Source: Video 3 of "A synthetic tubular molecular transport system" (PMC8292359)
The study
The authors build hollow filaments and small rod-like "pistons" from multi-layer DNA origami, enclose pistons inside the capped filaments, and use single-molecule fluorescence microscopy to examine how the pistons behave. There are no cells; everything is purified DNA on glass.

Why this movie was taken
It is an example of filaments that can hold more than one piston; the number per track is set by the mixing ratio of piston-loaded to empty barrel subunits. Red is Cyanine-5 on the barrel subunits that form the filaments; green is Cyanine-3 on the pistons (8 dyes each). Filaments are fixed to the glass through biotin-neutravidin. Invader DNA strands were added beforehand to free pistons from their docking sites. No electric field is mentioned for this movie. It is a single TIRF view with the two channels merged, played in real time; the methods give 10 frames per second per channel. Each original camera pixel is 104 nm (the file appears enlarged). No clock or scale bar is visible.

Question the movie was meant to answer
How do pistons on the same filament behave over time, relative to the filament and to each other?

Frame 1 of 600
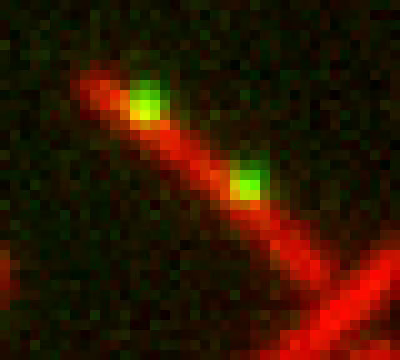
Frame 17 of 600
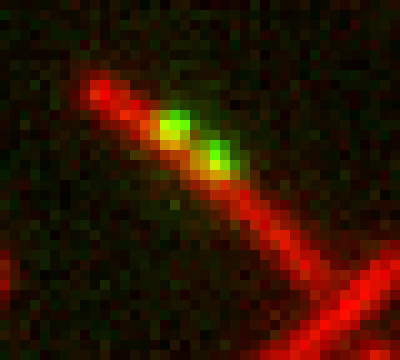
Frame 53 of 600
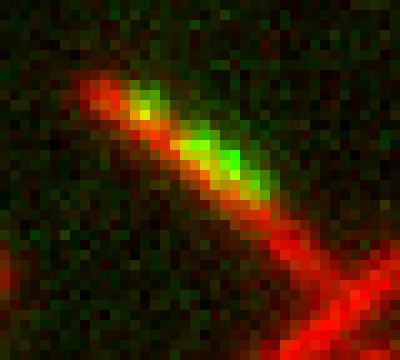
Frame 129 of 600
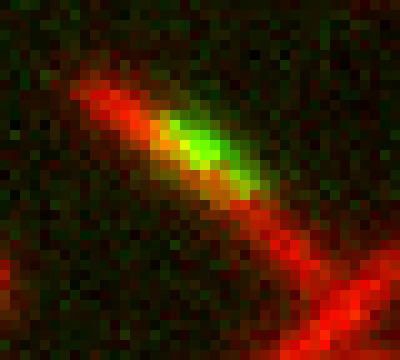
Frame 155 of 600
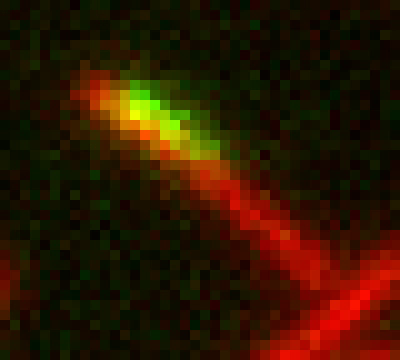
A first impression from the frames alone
Pistons never enter roughly the last third of the labelled filament. Frames: no sampled frame has a Cyanine-3 centre beyond about 2.0-2.1 µm from the free tip. The Cyanine-5 barrel signal continues for another 1 µm or more. Up to three pistons pack at this limit (frames 251, 291, 359), and a pair stays there (445-462). Established: freely diffusing pistons that cross half a micrometre in a few tenths of a second should sample the whole open bore within a minute. Inference: the bore is probably interrupted by a blocked or misfolded barrel, an unlabelled or bleached stuck piston, an internal cap, or a second filament abutting end to end. The labelled length would then overstate the usable track, which would bias any analysis that assumes the track runs the full filament. The segment's true end is hidden at the neighbour, so the excluded length is a minimum.

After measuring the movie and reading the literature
Pistons use only part of their tube
On the one filament filmed, small DNA rods shuttle for a minute in the first 1.9 micrometres or so of a labelled DNA tube at least 3.15 micrometres long and never enter the rest, probably because a flaw or joint hinders them there, a kind of obstruction the authors already describe.

On the one filament in this film, the pistons use only part of the tube they appear to sit in. The red barrel label runs for at least 3.15 µm from the free tip to a neighbouring filament. In fifty frames where the spot at the inner limit stands alone, its centre never passes 1.88 µm. Looser fits reach 2.1-2.3 µm, which I read as blur. The pistons approached this limit 15-32 separate times and crossed it none.

The emptiness beyond is real. A piston-sized spot added there was found in 500 of 500 trials, while the strongest true signal was about an eighth as bright. Colour leakage, bleaching and repeated frames do not explain it. The two channels are displaced, by an unknown amount along the axis, but the full range of piston centres, 1.85 µm, is unaffected by such a displacement and is about 1.3 µm shorter than the label.

The cause is untested. A strong obstruction in the bore is the best explanation: the authors attribute conserved stopping places to roadblocks and show misjoined and kinked filaments by electron microscopy. That it is permanent is not shown. In their ten-minute traces, pistons often stay in one stretch for 200-400 s and then leave, so one minute cannot separate 'blocked' from 'rarely crossed'. The first reader's expectation that a free piston should visit everything within a minute assumes a smooth bore, which this track, with several dwell sites, does not have.

I looked for a visible joint, and the test went against it. The red label dips by 11-13% near 2.25 µm, about 0.4 µm past the limit, but the filament of Movie 2 has an equal dip that its pistons pass, and the slight bend is fitted as well by a smooth curve.

Elsewhere the picture is mixed. In Movie 5 the piston covers 1.14 of 1.61 µm of label in ten minutes; in Movie 2 pistons cover 94%; Movie 4 cannot be scored because a neighbour hides one end. Most of 14 filaments in Movie 1 seemed partly explored, but that count is provisional. Figure 3d shows a filament explored from end to end.

The paper already equates confinement length with the distance between major roadblocks. What is left is a measured instance: on some filaments, labelled length is not the length that pistons use within the recording.

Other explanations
1. Rarely crossed barrier and short recording (about 40%, overlapping the best explanation): many of the paper's traces look like this. Only a longer film could decide; none exists here.
2. End-to-end joint of two filaments, with or without caps (about 20%, a sub-case). For: this filament's deepest interior red dip, 11-13%, and a bend lie near 2.15-2.27 µm. Against: Movie 2's filament has an equal 12% dip at 2.13 µm that its pistons pass, so a dip does not mark a block; the dip is about 0.4 µm beyond the raw limit; a smooth quadratic fits the bend as well as two kinks.
3. Dark stuck or still-docked piston as plug (about 10%): a bright one is excluded, a dark one cannot be tested.
4. Registration (<3%): a translation cannot lengthen the range of centres. A difference in magnification between the cameras was not measured, but a 40% one is implausible.
5. Missed dim or out-of-focus pistons (<3%): added spots 500 of 500 found; red stays equally sharp there.
6. Colour leakage: red changes by under 2-3% between high- and low-green frames. Rejected.

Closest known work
Nearest: PMC8292359 (opened), same system: roadblocks, confinement between roadblocks, TEM defect types. What is left as new: only the measured unused label in this movie (and in Movie 5), which the paper does not report where I looked. PMC8429550 (opened): commentary, nothing on unused length. PMC4980458 (passages read): DNA origami rings sliding on rod axles, seen by TEM and AFM; a different geometry, and the passages read do not compare usable with labelled track.

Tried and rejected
Missed dim pistons. Colour leakage. Repeated frames and bleaching. Translation as the whole cause. The red dip as a marker of a joint: rejected, Movie 2 has an equal dip that pistons pass. Threshold-crossing counts of 24-87 visits replaced by 15-32 hysteresis-counted approaches. Movie 4 fraction unusable because of a neighbouring filament. Movie 1 count kept only as provisional.

